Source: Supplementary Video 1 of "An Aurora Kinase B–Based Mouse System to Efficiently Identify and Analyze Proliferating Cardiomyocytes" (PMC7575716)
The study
The authors built a knock-in mouse in which tdTomato, a red fluorescent protein not fused to Aurora kinase B, is expressed from the Aurkb locus once Dre recombinase removes a stop cassette. They use it to study cell proliferation in the mouse heart.

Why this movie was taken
To follow live reporter cells in culture. Cells were isolated from the ventricles of neonatal (P1, within 24 h of birth) CAG-Dre × Aurkb-rox-tdTomato mice. CAG-Dre is not restricted to cardiomyocytes, so the cell type is not specified. Single panel: grey is apparently a transmitted-light image; the pink/red overlay is presumably tdTomato, reporting Aurkb transcription. Cells were kept at 37°C, 5% CO2; the methods state images every 30 min for 5 days. The printed clock runs from 1 d 8 h 54 min to 2 d 2 h 17 min in the usable frames. Scale bar 20 µm.

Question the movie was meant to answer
How do tdTomato-positive cells behave over time in culture?

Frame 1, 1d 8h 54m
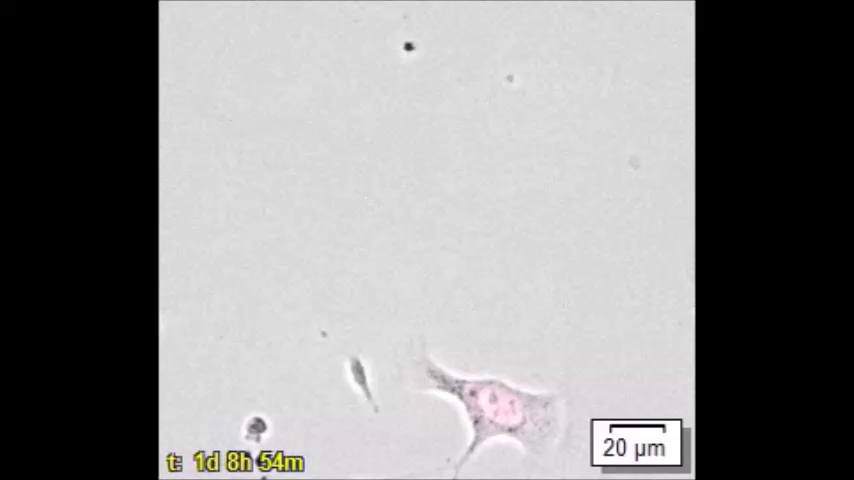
A ventricular cell from a newborn mouse heart has attached, spread and switched on the Aurkb locus, and its nucleus is still that of an interphase cell. From other work, Aurkb transcription is low in G1 and rises toward G2/M, when Aurora kinase B corrects chromosome attachments and supports cytokinesis. Here Dre has removed the stop cassette, so the same promoter drives free tdTomato. The reporter therefore shows promoter activity, not where the kinase sits, and because tdTomato is long-lived it can outlast the transcription that made it. The experiment asks whether a positive cell actually goes on to divide.

The positive cell has a broad thin lamella on one side and tapered processes elsewhere, so it is adherent and probably motile. Its oval nucleus holds several dark bodies, probably nucleoli, which argues that mitosis has not begun. tdTomato is strongest over the nucleus, probably because the free protein enters it and the cell is thickest there. The shape suggests a fibroblast-like stromal cell, but a cardiomyocyte cannot be excluded from one frame.

A much smaller spindle-shaped cell or cell fragment nearby has no detectable tdTomato, and a rounded, compact body is probably a dead or unattached cell. The sparse culture leaves ample room for migration.

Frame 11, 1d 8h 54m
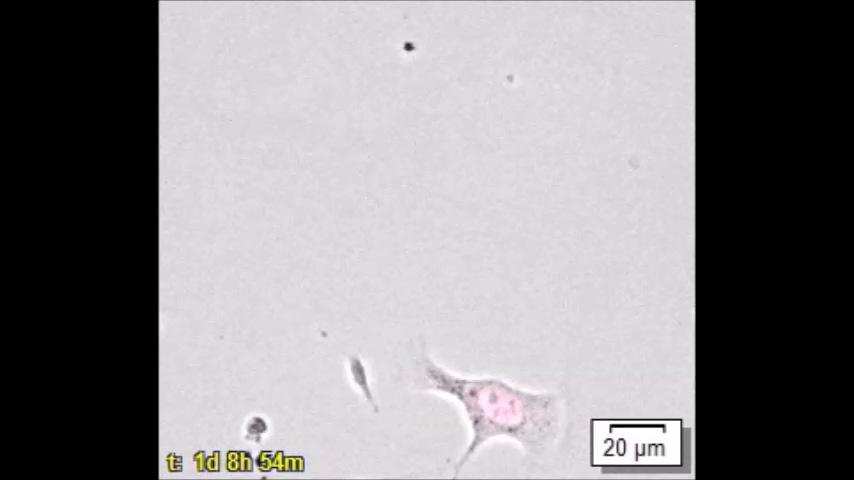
The tdTomato-positive cell is still in interphase, and no biological time has passed: the printed clock has not advanced, so this is the same time point shown again. Its lamella, tapered processes, oval nucleus and nucleolus-like bodies are all unchanged, as is the small tdTomato-negative neighbour. This stillness therefore says nothing about whether the cell is pausing, migrating slowly or approaching mitosis, and the slight difference in tint around it is video compression rather than a change in Aurkb promoter activity.

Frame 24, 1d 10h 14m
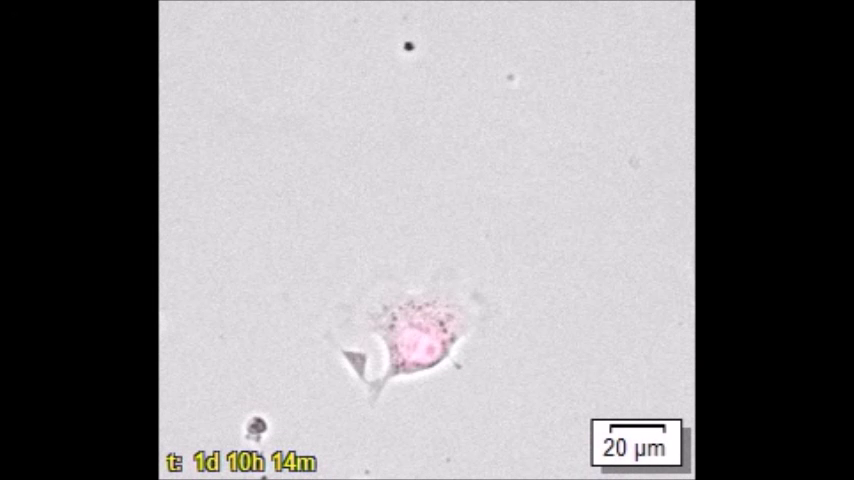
The tdTomato-positive cell has migrated, carrying its nucleus about 35 µm in 80 minutes while debris on the dish stayed put. That averages roughly 27 µm/h, brisk for a fibroblast-like cell, and assumes this is the same cell across the unsampled gap. It has withdrawn its former broad side and long process and spread a thin, granule-rich lamella ahead of the nucleus, leaving a smooth rear edge. Probably actin polymerisation drives the new front while actomyosin contraction and adhesion release bring up the rear. The earlier broad lamella was therefore not a lasting leading edge. Such motility favours a stromal cell over a cardiomyocyte, without proving it.

The small tdTomato-negative neighbour is now triangular and appears to touch the positive cell's tapered process, so it may be pulled or responding to contact.

The nucleus still holds nucleolus-like bodies, so mitosis has not visibly begun. tdTomato looks stronger, and its summed signal is about 1.7 times higher over a somewhat larger area, so thickening alone does not explain it. The dead body nearby is tinted slightly more too, so rising Aurkb transcription is possible but not established.

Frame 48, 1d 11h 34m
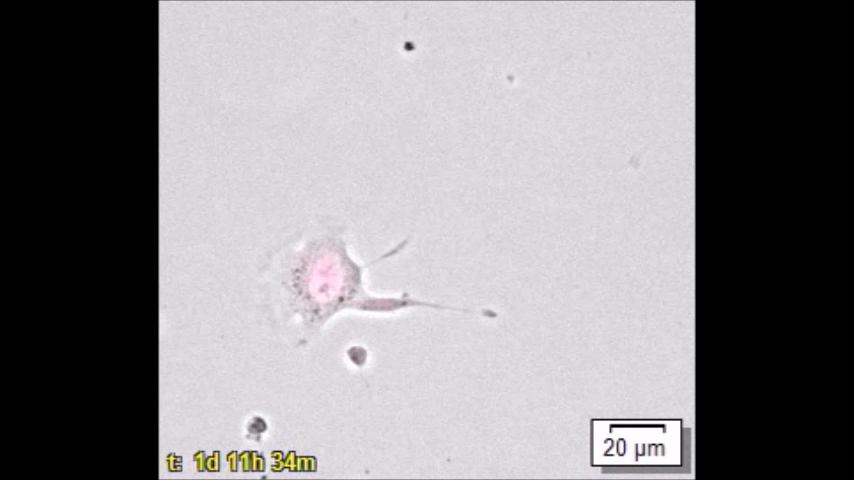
The tdTomato-positive cell is still migrating in interphase. Its nucleus has moved about 42 µm in 80 minutes, roughly 32 µm/h, so the earlier speed was not a single burst. The cell has turned: a thin lamella now spreads on the side where the small neighbour had been, with granules gathered between it and the nucleus. Behind, the cell draws out a tail about 50 µm long, with a cytoplasm-filled swelling and a thin thread. The tail's tip lies near the cell's former margin, so an old adhesion probably held while the body moved on. A second slender rear process may be another slow-releasing attachment.

The small neighbour has rounded up almost in place and no longer touches the cell. It was therefore not carried along, and it may have lost tension or adhesion. It shows a weak tint that the dead body nearby lacks, but one time point cannot separate reporter from a passing imaging effect.

Nucleolus-like bodies persist, so mitosis has not visibly begun. tdTomato at its brightest over the nucleus is almost unchanged, while the cell's summed signal is nearly a third lower. A stable protein should not vanish in 80 minutes, and the dead body's tint fell as well, so imaging variation limits what changes of this size say about the promoter.

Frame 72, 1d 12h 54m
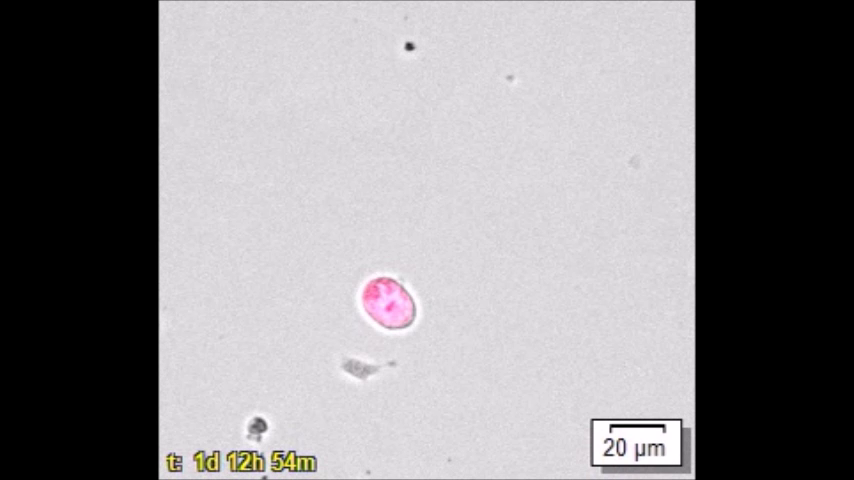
The tdTomato-positive cell has stopped crawling and rounded up, probably to enter mitosis. Within 80 minutes it withdrew its lamella, tail and slender process into a smooth oval about 22 by 17 µm. Its centre now lies about 25 µm back toward the former tail, so the tail adhesion probably outlasted those at the front and the body recoiled toward it. In other dividing cells, Cdk1 activity dismantles focal adhesions while cortical actomyosin and osmotic pressure round the cell, making room for the spindle.

The nuclear outline is no longer distinct, but chromosomes cannot be resolved, so mitosis is not proven. The smooth edge without blebs argues against typical apoptosis; simple detachment remains possible. tdTomato looks much stronger, consistent with late-cycle Aurkb expression, but rounding also thickens the cell and concentrates existing protein.

The small neighbour has spread again almost in place, so its earlier rounding was reversible rather than a sign of death.

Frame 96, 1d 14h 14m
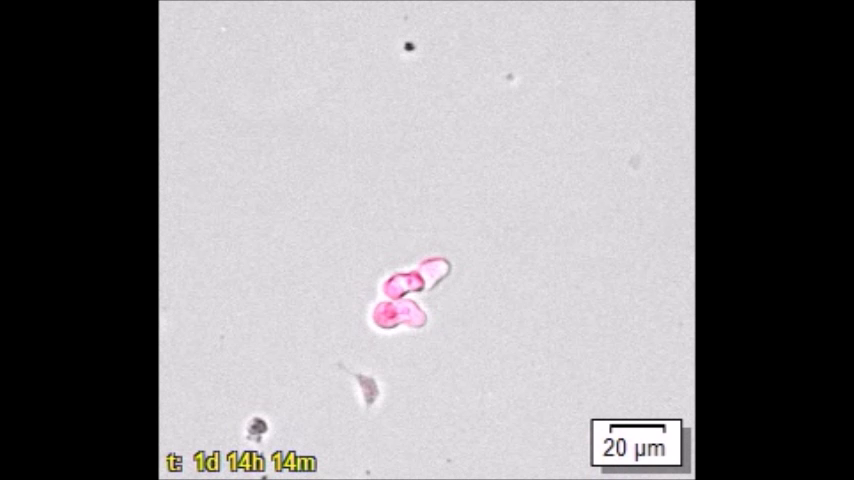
The tdTomato-positive cell has very probably divided: two bodies of roughly similar size and similar summed reporter signal now lie side by side where the rounded cell was, so the earlier rounding was most likely mitotic. Cleavage occurred within this 80-minute gap. Chromosome segregation and furrowing were not sampled, and no midbody is resolved, so the daughters may still be joined by a bridge.

Both bodies are lobed, and one extends a pale, thin-looking lobe away from its sister. Probably they are blebbing and starting to re-spread as cortical tension falls and adhesions rebuild; in other cells, blebs at the poles release pressure during division (PMC7423972). Apoptotic fragmentation can also produce lobes, but two comparable, smooth-edged bodies fit division better; renewed spreading would settle it.

Both retain tdTomato, as expected if they shared the mother's long-lived protein; this does not show that the Aurkb promoter is still active.

The small neighbour has turned and shifted about 8 µm, drawing out a thread toward its former position, so it moves too. It is faintly tinted, about as strongly on average as the spread mother once was. The dead body's tint rose as well, though to half that level, so reporter expression is possible but not established.

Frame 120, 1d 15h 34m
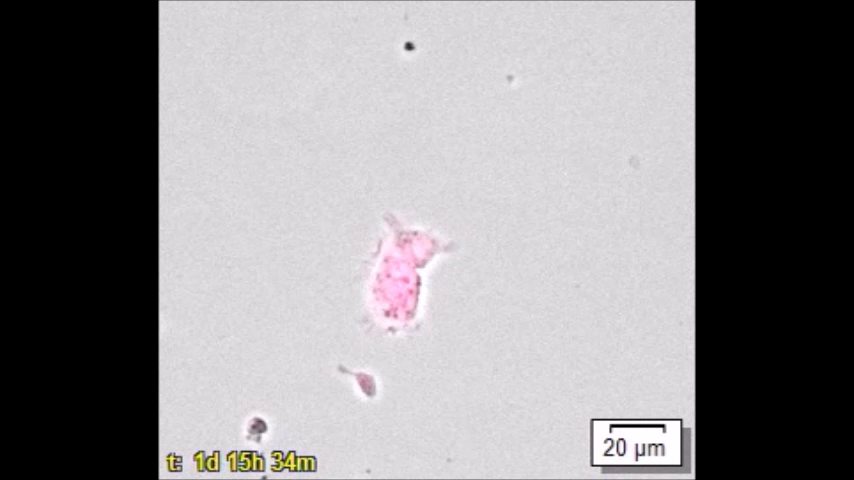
The tdTomato-positive pair is alive and re-adhering, which argues strongly against the apoptotic alternative. Within 80 minutes the smooth, lobed bodies have flattened into a granular mass about 35 µm long, with short processes and fine, filopodium-like projections at its margins. As mitotic cortical tension falls, rebuilt adhesions and actin-driven protrusion probably spread the cells again.

Whether two separate daughters exist cannot be settled at this moment. A smaller lobe joins a larger body at a notch, and each holds a pale, rounded area that could be a nucleus, but no continuous border divides them. The smaller lobe carries only about a fifth of the summed tdTomato, whereas the two rounded bodies had carried nearly equal shares. Cytoplasm may therefore have been redistributed through an open bridge or by partial furrow regression, unless overlap hides the true border; their moving apart would decide it.

tdTomato looks paler and more even, as expected in thinner cytoplasm. Its summed signal has not fallen, so promoter shutdown cannot be inferred.

The small neighbour has drawn its body into a teardrop while its thread remains extended. Its tint has roughly doubled, clearly above that of the dead body, so it may now carry some reporter, whether made there or taken up.

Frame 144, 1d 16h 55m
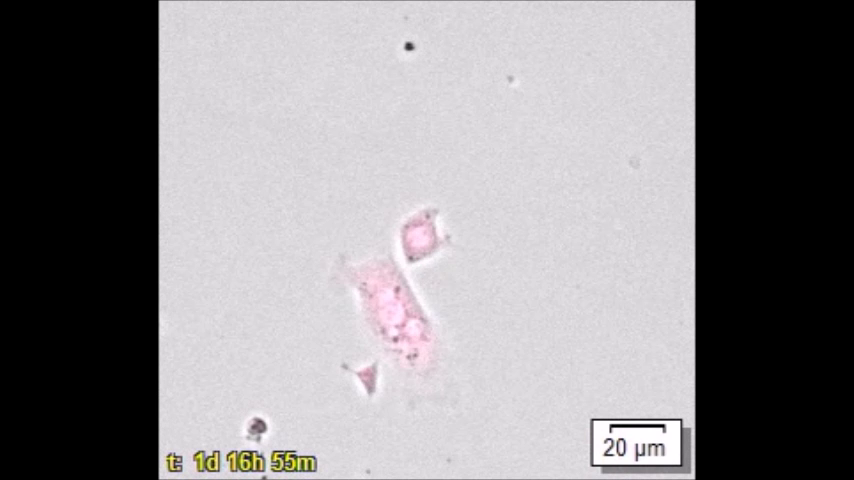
The positive cell's division produced separate cells: a clear strip of bare dish now runs between two tdTomato-positive bodies, which rules out a cleavage failure that left everything in one binucleate cell. A fine residual bridge could still go unresolved where their corners lie closest.

The two are spreading unequally. The larger has flattened to about 50 µm long, with faint lamellae at both ends, so it is probably rebuilding adhesions and testing two fronts before polarising. Its sister remains a compact diamond of about 15 by 20 µm with short corner processes and one pale, nucleus-like area. The larger cell also holds about 3.5 times as much summed tdTomato. Because free tdTomato fills the cytoplasm, this suggests that she received more cytoplasm and did not merely spread further, although the display scaling makes the ratio approximate.

The larger cell holds several pale, rounded areas of different sizes. These may be one nucleus plus vacuoles, or multiple nuclei from faulty segregation; a DNA label would decide.

Both retain tdTomato, paler where the cell is flatter, as expected for inherited protein. The small neighbour has become triangular but stays anchored by its thread.

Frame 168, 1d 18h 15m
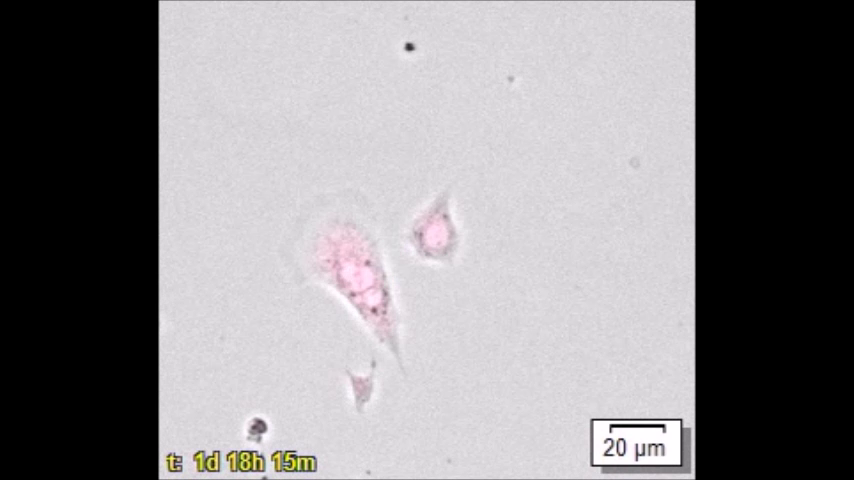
The larger daughter has settled its contest between two fronts: the lamella at one end won, and the other collapsed into a tapered tail. It now spans about 70 µm, with a broad, very thin fan ahead. Its pale bodies have advanced about 18 µm in 80 minutes, roughly 14 µm/h or half the mother's pace. Probably Rac-driven actin assembly sustains the front while Rho-driven contraction narrows the rear.

The smaller daughter has shifted only about 6 µm but has extended a tapered process. Bare dish over 10 µm wide now separates the sisters with no visible bridge, so abscission is probably complete.

Three pale bodies travel together in the larger cell, and tdTomato is not excluded from them. This weakens the vacuole reading and leaves several nuclei, or one lobed nucleus, possible, although overlying cytoplasm could contribute signal.

The small neighbour has moved about 5 µm away while two process tips stayed nearly in place, so it appears to be pulling against old adhesions.

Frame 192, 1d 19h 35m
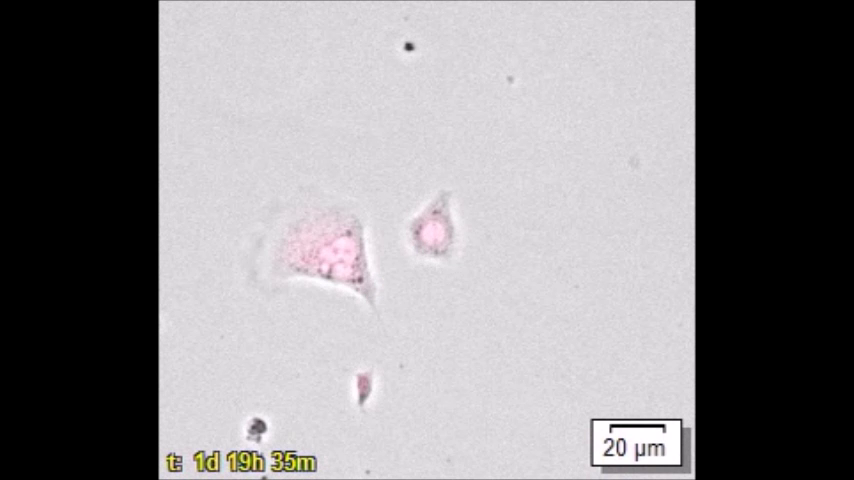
The larger daughter is turning as it crawls. Its thin fan now spreads mainly to the side away from its sister, and its tail has shortened by about 20 µm, leaving a concave, smooth rear. The pale bodies moved only about 12 µm in 80 minutes, so the rear closed up faster than they advanced. Probably the tail adhesion released under actomyosin tension. A small speck now lies near the old tail tip, possibly a membrane remnant torn off there, though debris cannot be excluded.

The pale bodies have rearranged from a row into a compact cluster, with tdTomato still strong over them. The largest, about 12 µm across, contains dark nucleolus-like spots and is probably a nucleus. A smaller pale area presses against it, and a small bright body lies beside both. A second nucleus or a nuclear lobe would explain the smaller area, and a vacuole the bright one.

The smaller daughter barely moved and keeps one rounded nucleus-like area. The sisters are now about 17 µm apart.

The small neighbour lost both upper processes and contracted to a teardrop. Its tint deepened, mainly because it shrank, though its summed signal also rose by about a quarter. The same cell was equally compact and dark at the start without any tint, so compaction alone cannot create the signal; weak reporter, made there or taken up, is plausible.

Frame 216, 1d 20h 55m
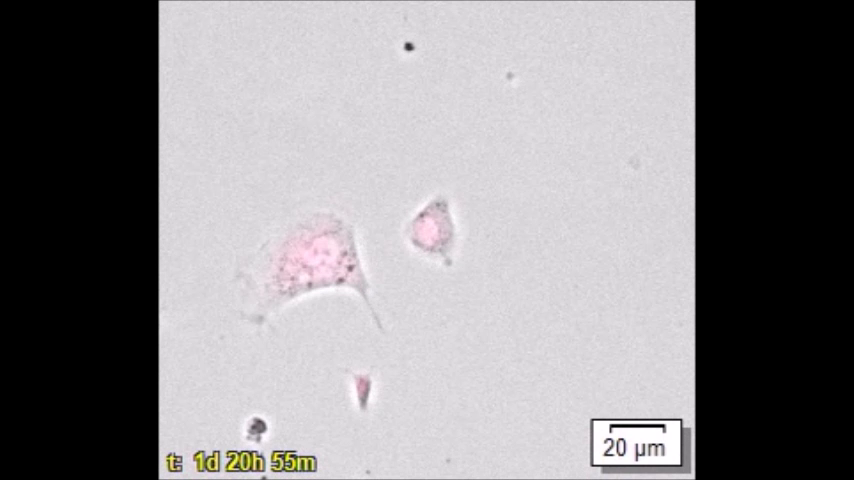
The larger daughter is still turning, now pulling between two anchors more than it advances. Its nuclear region moved only about 8 µm in 80 minutes, slower again. The front facing its former heading has drawn back, while a thin veil and a new knobbed process have extended on the far side. The tail tip held or lengthened slightly, leaving a thread about 16 µm long, and the edge between the two anchors has bowed into a smooth concave arc. Such arcs are typically contractile actomyosin bundles strung between adhesions.

The nucleolus-like spots persist inside the largest pale area, now about 13 µm across, which strengthens its reading as a nucleus. The smaller pale area still lies against it, so a second nucleus or a lobe remains possible. The whiter body now lies apart and looks more like a vacuole, but micronuclei are not excluded.

The smaller daughter shortened one process and extended a knobbed one opposite, with almost no net movement, so it probably has no stable front. tdTomato persists in both without a clear change. The small neighbour is nearly stationary.

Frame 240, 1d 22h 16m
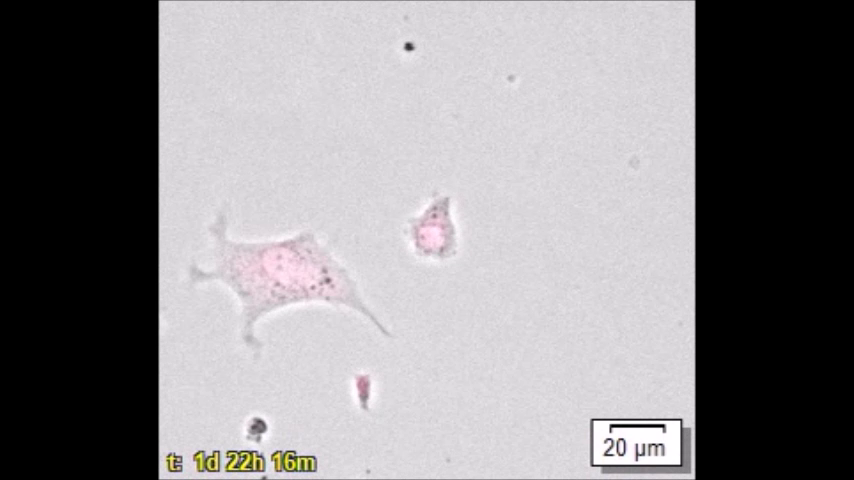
The larger daughter has regained ground: its nucleus moved about 15 µm away from its sister in 80 minutes, twice the previous distance. It advances without its broad fan. The thin veil has given way to three knob-tipped processes, with smooth concave edges between two of them and along the flanks. Probably the membrane withdrew between adhesions that held, leaving contractile actomyosin arcs strung between them. The tail did not release; its tip lies a few micrometres further back, so the cell is stretched to nearly 80 µm.

One oval nucleus about 14 µm long, with several nucleolus-like spots, now stands out, and the separate whiter body is no longer evident, as expected if it was a transient vacuole. A dimmer pale area, also rich in tdTomato, still adjoins the oval on its rear side. Its border is indistinct, so it could be a second nucleus slightly out of focus, a lobe or thick cytoplasm.

The smaller daughter lost its knobbed process and has a ragged margin, but barely moved. tdTomato persists in both, highest over the nuclei and paler in the larger cell's thin cytoplasm. The small neighbour is essentially unchanged.

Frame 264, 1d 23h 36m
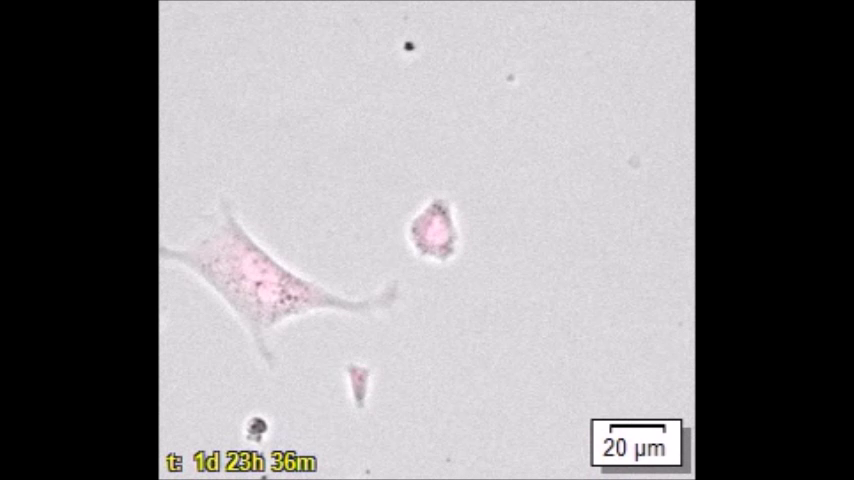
The larger daughter has become a stretched, multipolar cell, pulling from several anchors at once. It spans at least 85 µm, because its forward process now runs out of view, and its flanks have drawn into long concave edges, as expected if actomyosin tension is carried between adhesions. The old tail attachment has probably released. The rear process now curves toward the sister and ends in a small flare about 19 µm from the former tip, which looks more like fresh protrusion than passive trailing. Its flare lies about 15 µm from the sister, but one frame cannot show attraction.

The larger cell now shows two separate pale, tdTomato-rich areas, their centres about 10 µm apart, the forward one with nucleolus-like spots. One lobed nucleus, two nuclei, or a nucleus beside another body all remain possible.

The smaller daughter has withdrawn its peak into a compact, ragged outline without migrating. The small neighbour has broadened at one end and its tint has paled, mostly because it is thinner; the tint remains well above that of the dead body, so thinning diluted the signal without removing it.

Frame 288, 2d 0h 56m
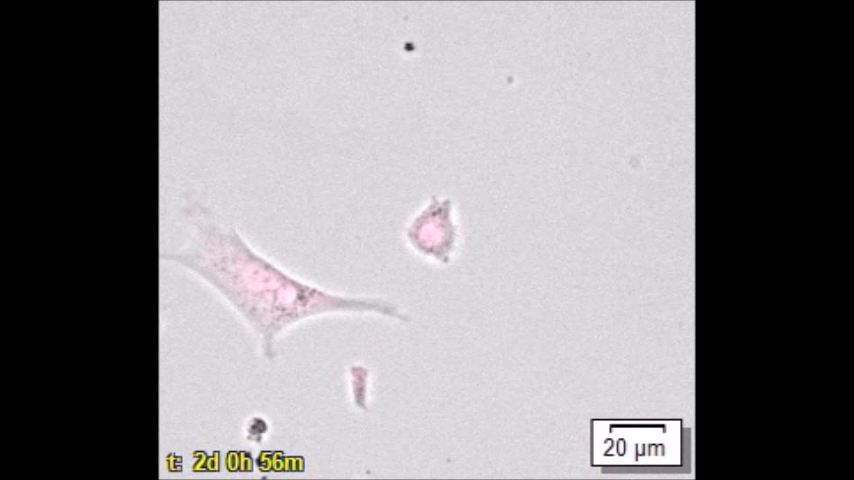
The larger daughter has stalled under opposing pulls: its spotted nuclear region shifted only about 5 µm, not forward, while its edges kept remodelling. One sharp front process has given way to a faint, ragged protrusion reaching roughly 13 µm beyond the old tip, probably new actin-driven spreading that has not yet gained enough adhesion to move the body. The process beyond the field edge persists, and the lower process tip barely moved, so both probably still anchor the cell.

The rear process lost its flare, straightened and swung its tip away from the sister, widening the gap to about 25 µm. Attraction toward her therefore looks unlikely.

An oval area with nucleolus-like spots sits beside a smaller, rounder, brighter body lacking them. They have turned about each other as the cell narrowed, yet their centres stay about 12 µm apart, which two nuclei, one lobed nucleus or a nucleus held beside a vacuole would all allow.

The smaller daughter keeps one round, tdTomato-rich nucleus-like area and reshapes short spikes without migrating. Neither sister shows rounding for another division, and the small neighbour is nearly stationary.

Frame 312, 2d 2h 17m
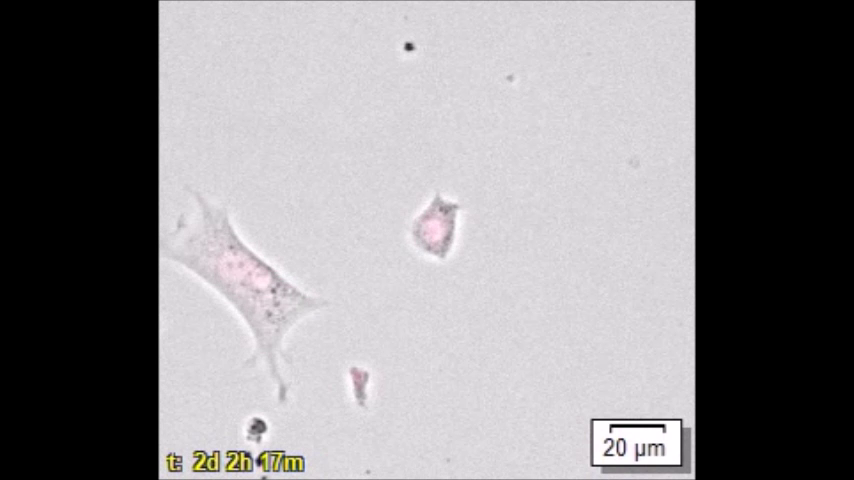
The larger daughter has broken its stall by letting go at the rear. The process trailing toward its sister shortened by about 30 µm to a small point, while the nucleus moved about 10 µm forward, so a rear adhesion probably failed under actomyosin tension. The lower process lengthened by about 16 µm to a knobbed tip, so it was growing as well as anchoring. At the front, the faint ragged protrusion has become a tapered process, with a notched veil beside it.

The spotted oval area and the brighter round body advanced together, both rich in tdTomato, so two nuclei or one lobed nucleus remain open. Granules once clustered at the rear process's base have scattered through the flattened cytoplasm.

tdTomato has faded in both sisters, by more than half in the larger and over a third in the smaller, which did not flatten. A stable protein should not be lost so fast, so a shared imaging cause is likelier than promoter shutdown.

The smaller daughter smoothed its margin but barely moved, and the small neighbour only notched its upper edge. Twelve to thirteen hours after the mother rounded up or divided, both sisters remain tdTomato-positive without rounding again. Signal here therefore records cycling, past or present, rather than imminent division.

